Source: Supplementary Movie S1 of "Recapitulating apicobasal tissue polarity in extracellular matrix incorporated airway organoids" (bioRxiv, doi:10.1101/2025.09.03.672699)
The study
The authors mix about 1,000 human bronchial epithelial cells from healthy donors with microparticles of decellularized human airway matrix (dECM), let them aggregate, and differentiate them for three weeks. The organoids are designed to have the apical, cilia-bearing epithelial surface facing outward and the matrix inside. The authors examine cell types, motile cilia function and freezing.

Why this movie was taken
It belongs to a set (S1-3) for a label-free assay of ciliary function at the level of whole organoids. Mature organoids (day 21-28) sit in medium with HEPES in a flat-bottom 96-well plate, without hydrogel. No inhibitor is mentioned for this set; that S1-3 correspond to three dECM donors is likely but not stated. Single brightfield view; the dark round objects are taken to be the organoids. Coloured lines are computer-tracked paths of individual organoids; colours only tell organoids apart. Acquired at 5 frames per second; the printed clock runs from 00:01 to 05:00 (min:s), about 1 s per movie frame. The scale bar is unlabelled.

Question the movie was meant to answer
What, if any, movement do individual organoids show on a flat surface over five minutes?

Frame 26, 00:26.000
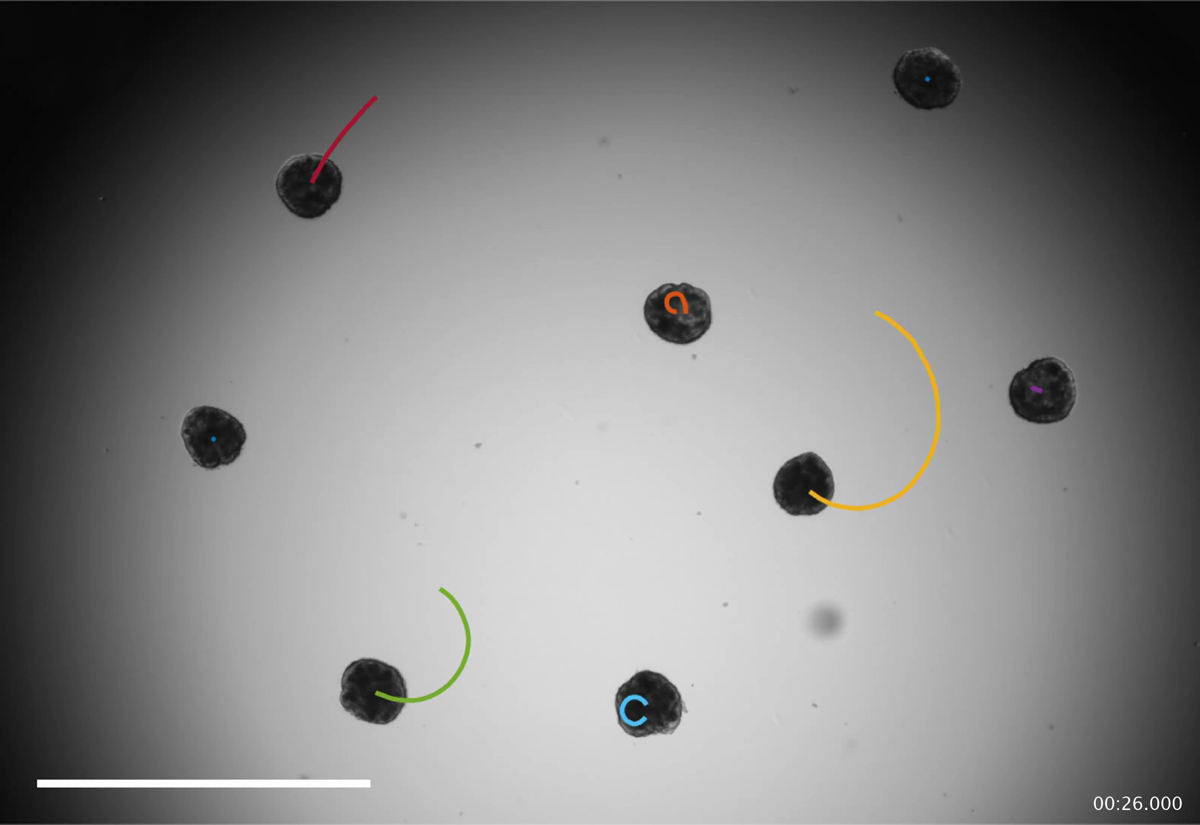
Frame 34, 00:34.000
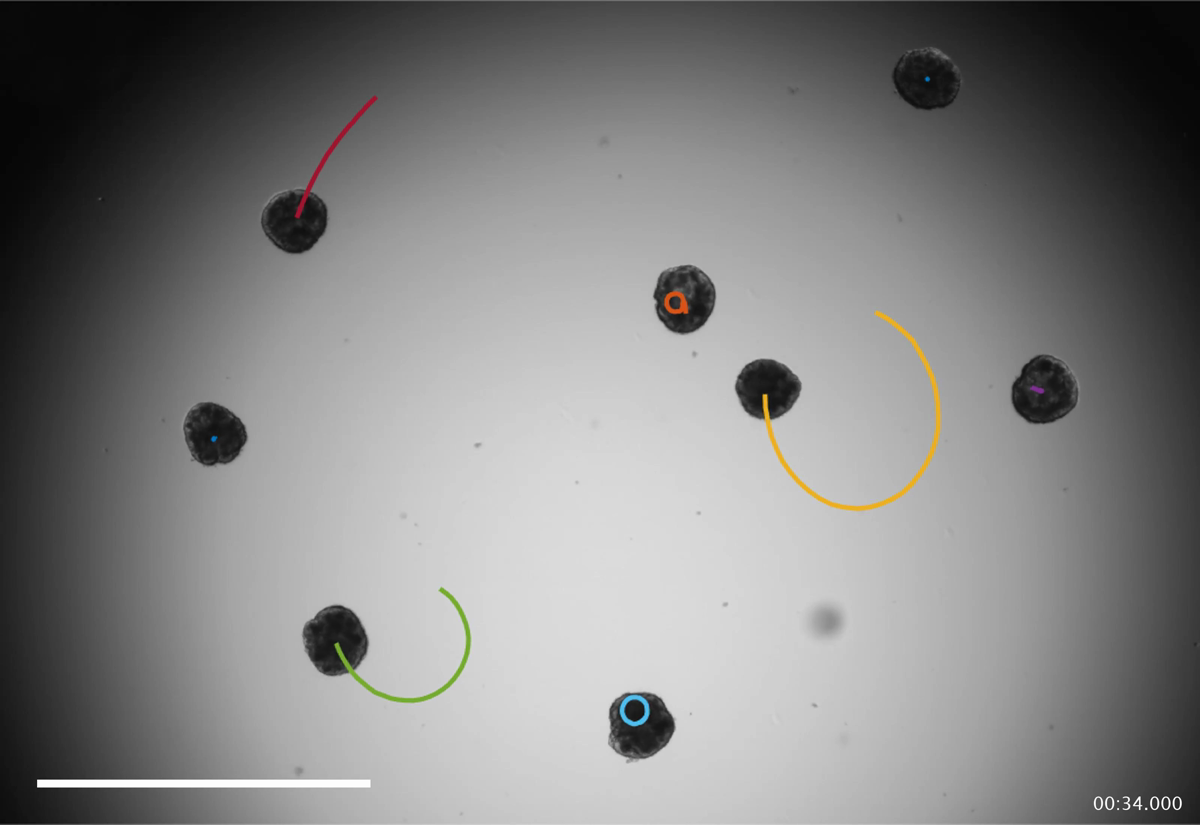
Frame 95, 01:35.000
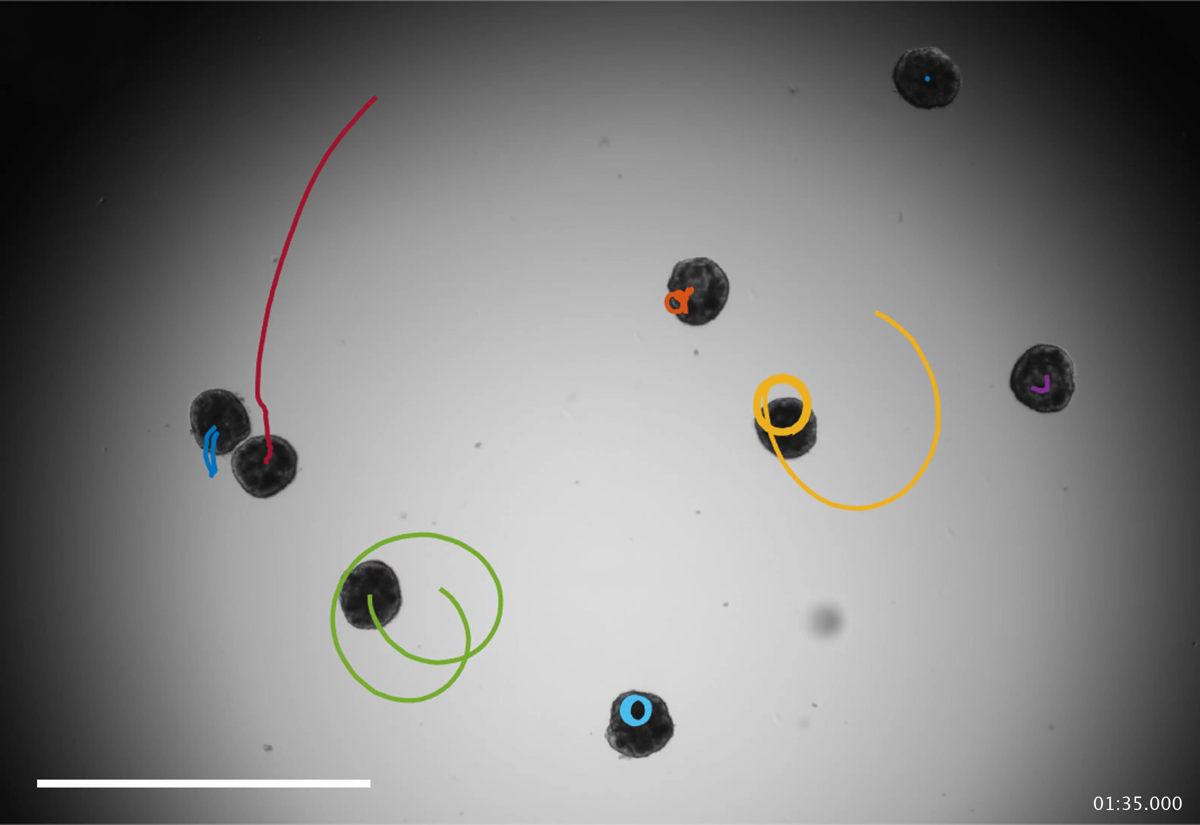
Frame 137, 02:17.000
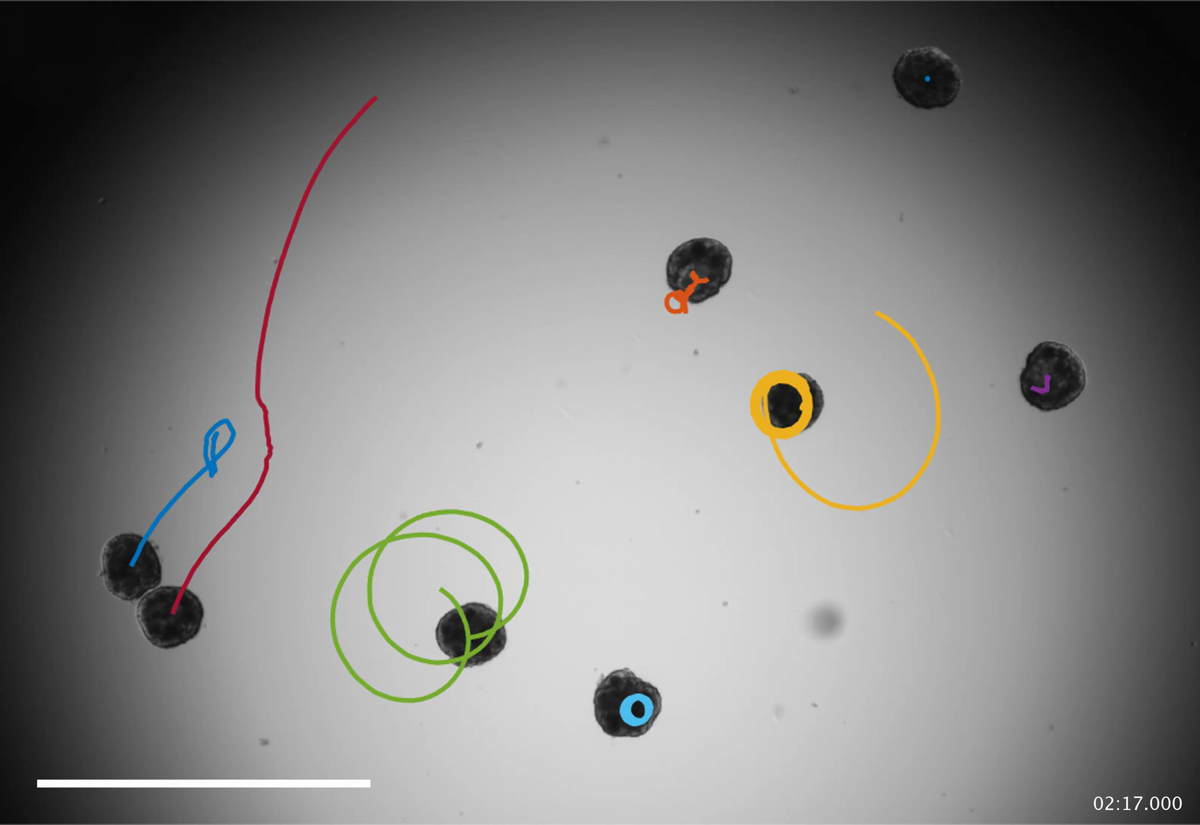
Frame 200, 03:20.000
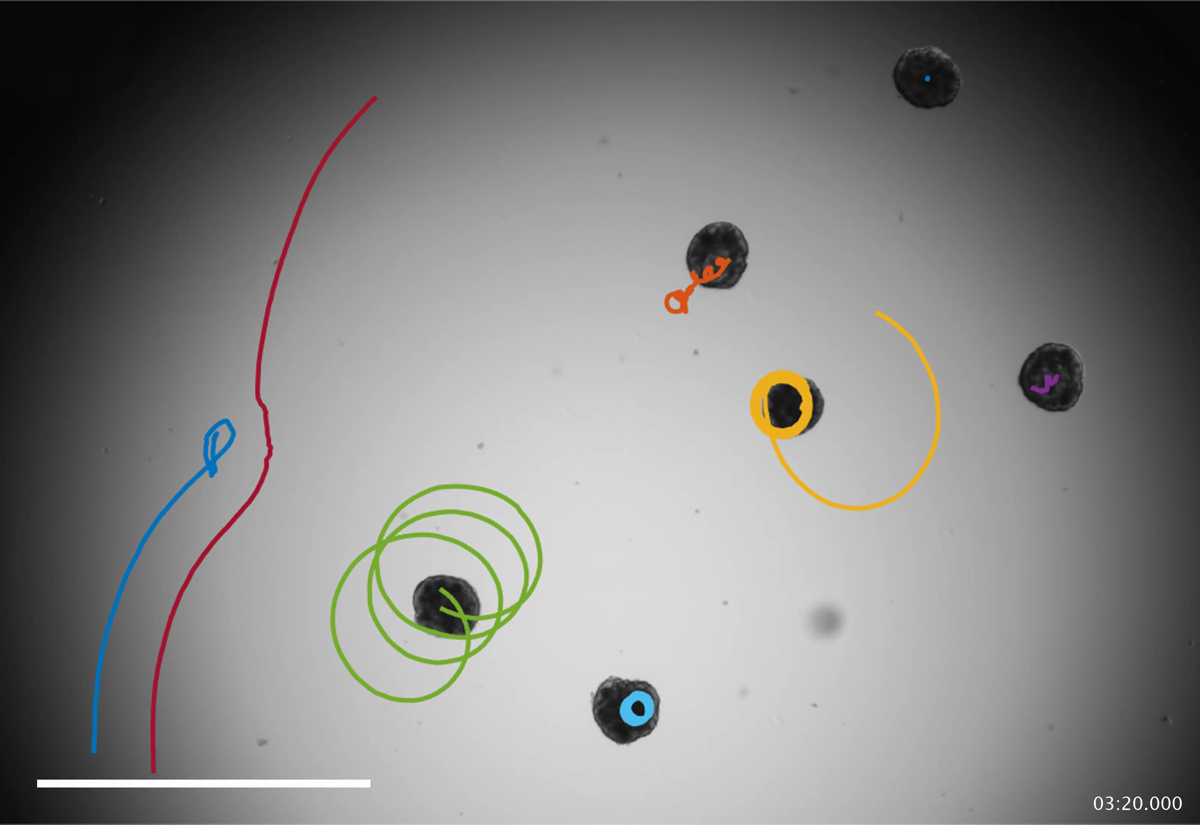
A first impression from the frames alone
A resting organoid stirs before contact, then travels with the glider as one rotating body. Seen: the left organoid is nearly still for about 55 s and starts to slide and turn while a gap to the glider remains. After contact near frame 71 it briefly swings back. The two bodies and the line joining them then turn together, and the pair leaves the field in contact at nearly the glider's solo speed. Established knowledge: other ciliated swimmers near a surface (Volvox) can form flow-mediated bound pairs, so contact does not prove a bond. Inference: flow or a fine strand may have freed a weakly adherent organoid whose own cilia then add thrust. Locked body rotation favours a mucus or cell bridge over a purely hydrodynamic pair. Waking by a neighbour would mean that resting organoids are not necessarily cilia-deficient, which matters for a motility assay.

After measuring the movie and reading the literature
Some colliding ciliated airway organoids travel as pairs
A nearly still airway organoid, already creeping slightly, moved off as a swimming neighbour closed in, slid against it for about ten seconds, and then turned and travelled with it as one body; lasting pairs formed in 4 of 9 contacts seen in four movies, but the other two measured pairs besides one in S3 were locked only briefly or incompletely.

First, the limits. The waking is one event. No cause could be tested: the movies have no tracer beads, no view of the gap, no mucolytic and no cilia-dead partner. The inhibitor movie, in the frames viewed, has no collision.

What is seen in S1 stands. L stays within half a pixel for 25 s, then creeps in two jerks while R's centre is 180-260 px away. It leaves near frame 57, when the edge gap is roughly 40-55 px, moving away from R and faster as the gap closes. This looks like a push by fluid ahead of R, and has the wrong sign for a strand. But L already moved in jerks, so chance is not excluded; an S7 organoid also drifted 25 px untouched, although with others fairly near.

Were L's cilia beating beforehand? Two specks stream outward beside it from frame 1, and the pair later keeps about 95% of R's speed. Against this, specks also move in the inhibitor movie, though mostly far from organoids, and L barely moves alone. I hold this at about two in three.

Touch and locking are separate in S1. For about 12 s the bodies turn opposite to the line joining them: they slide. From frame 83-85 they turn with it. Over frames 111-166 the axis turns -49 degrees, L -50 and R -48, at constant spacing. A sticky link such as mucus or tangled cilia fits best, but was not seen.

Other movies support pairing more than rigid locking. Lasting pairs occur in S3, S7 and S10, so 4 of 9 contacts I noted lasted and 5 parted (not an exhaustive census). The S3 pair co-rotates for 48 s, then mismatches for 12 s. The S10 pair co-rotates only in frames 202-214, after at least 40 s in contact without it. In S7 one body follows the axis and the other does not fully. Flow coupling may therefore be enough for some pairs.

The paper does not discuss contacts. Its panels 5C and 6I nevertheless show the S3, S7 and S10 pairs as side-by-side tracks, and 5D and 6J treat organoids as independent. Airway spheroids joining on their own are known from Anthrobot 'superbots' (PMC10811512), and built assemblies from AggreBots. What remains new is small: a measured slide-then-lock after a chance meeting, recruiting a near-immobile partner. For the assay, paired stretches should be flagged, and low speed need not mean poor cilia.

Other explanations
(a) Flow-only bound pair, 25% in S1, more likely elsewhere. For: L moves before touch, so flow acts across a gap; S7 and S10 pairs travel without full co-rotation; pairs and contacts can part. Against in S1: sliding before locking, matched rotation through a spin reversal; near-wall theory (PMC10300678) finds walls destabilise pusher dimers and small puller clusters (N=2-5) unstable.
(b) L is cilia-dead cargo, about 25%. For: at most about 0.3 px/s alone; speck evidence weak. Against: spontaneous jerks, little loss of pair speed.
(c) A strand pulls L before contact, about 10%. For: early creep is toward R. Against: none visible; from frame 57 L moves away from R.
(d) L's start at frame 57 is its own stick-slip, about 25%. For: earlier jerks; in S7 a resting organoid moves about 25 px in frames 155-195 without touching any neighbour, then stops. Neighbours were then within a few diameters, so that case cannot decide. Against: smooth rise as the gap closes.
(e) The green circler disturbed L near frame 42 (about 190 px away, rough): weak.
(f) Drawn-line or tracking artefact: rejected for S1; lines masked and texture used. Tracker error cannot be excluded for S3 frames 194-206 and S10 spacing.

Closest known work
Nearest: PMC10811512 (Anthrobots 2023; passages opened): airway ciliated spheroids; 'superbots' form by random self-aggregation and fusion in a small dish; collisions named as a likely cause of changed trajectories. Same: spontaneous joining of airway-derived ciliated bodies. Left as new: seconds-scale sliding then co-rotation after a chance meeting, measured, and joining by a nearly immobile partner; not in the passages read.
PMC12467051 (AggreBots 2025; passages opened): guided aggregation of airway spheroids, including CCDC39-mutant modules, alters motility. Differs: deliberate aggregation.
PMC10300678 (squirmers near walls; passages opened): theory of encounters and clusters near walls. Differs: no organoids or adhesion.
PMC12376695 (Anthrobot life cycle; passages opened): mergers during growth in Matrigel. Differs: not swimming collisions.
Volvox bound pairs: memory only; not found in the search, so untested.

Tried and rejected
First tracker failed; replaced by masked disc template. A check returned nothing; replaced by a check. S7 tracking lost in a check (cc 0.13-0.28), redone in a check: full locking not supported. S10 locking before frame 202: measured and not found. Long-range matching of L over 57-71 and 85-101 rejected (cc 0.44-0.57). Speck test against EHNA movie S4: moving specks there too, so the claim was weakened. Purple organoid in S1 as a second 'woken' case rejected: already moving at frame 4. S7 light-blue as an isolated spontaneous start rejected: neighbours within a few diameters. Stage drift rejected.

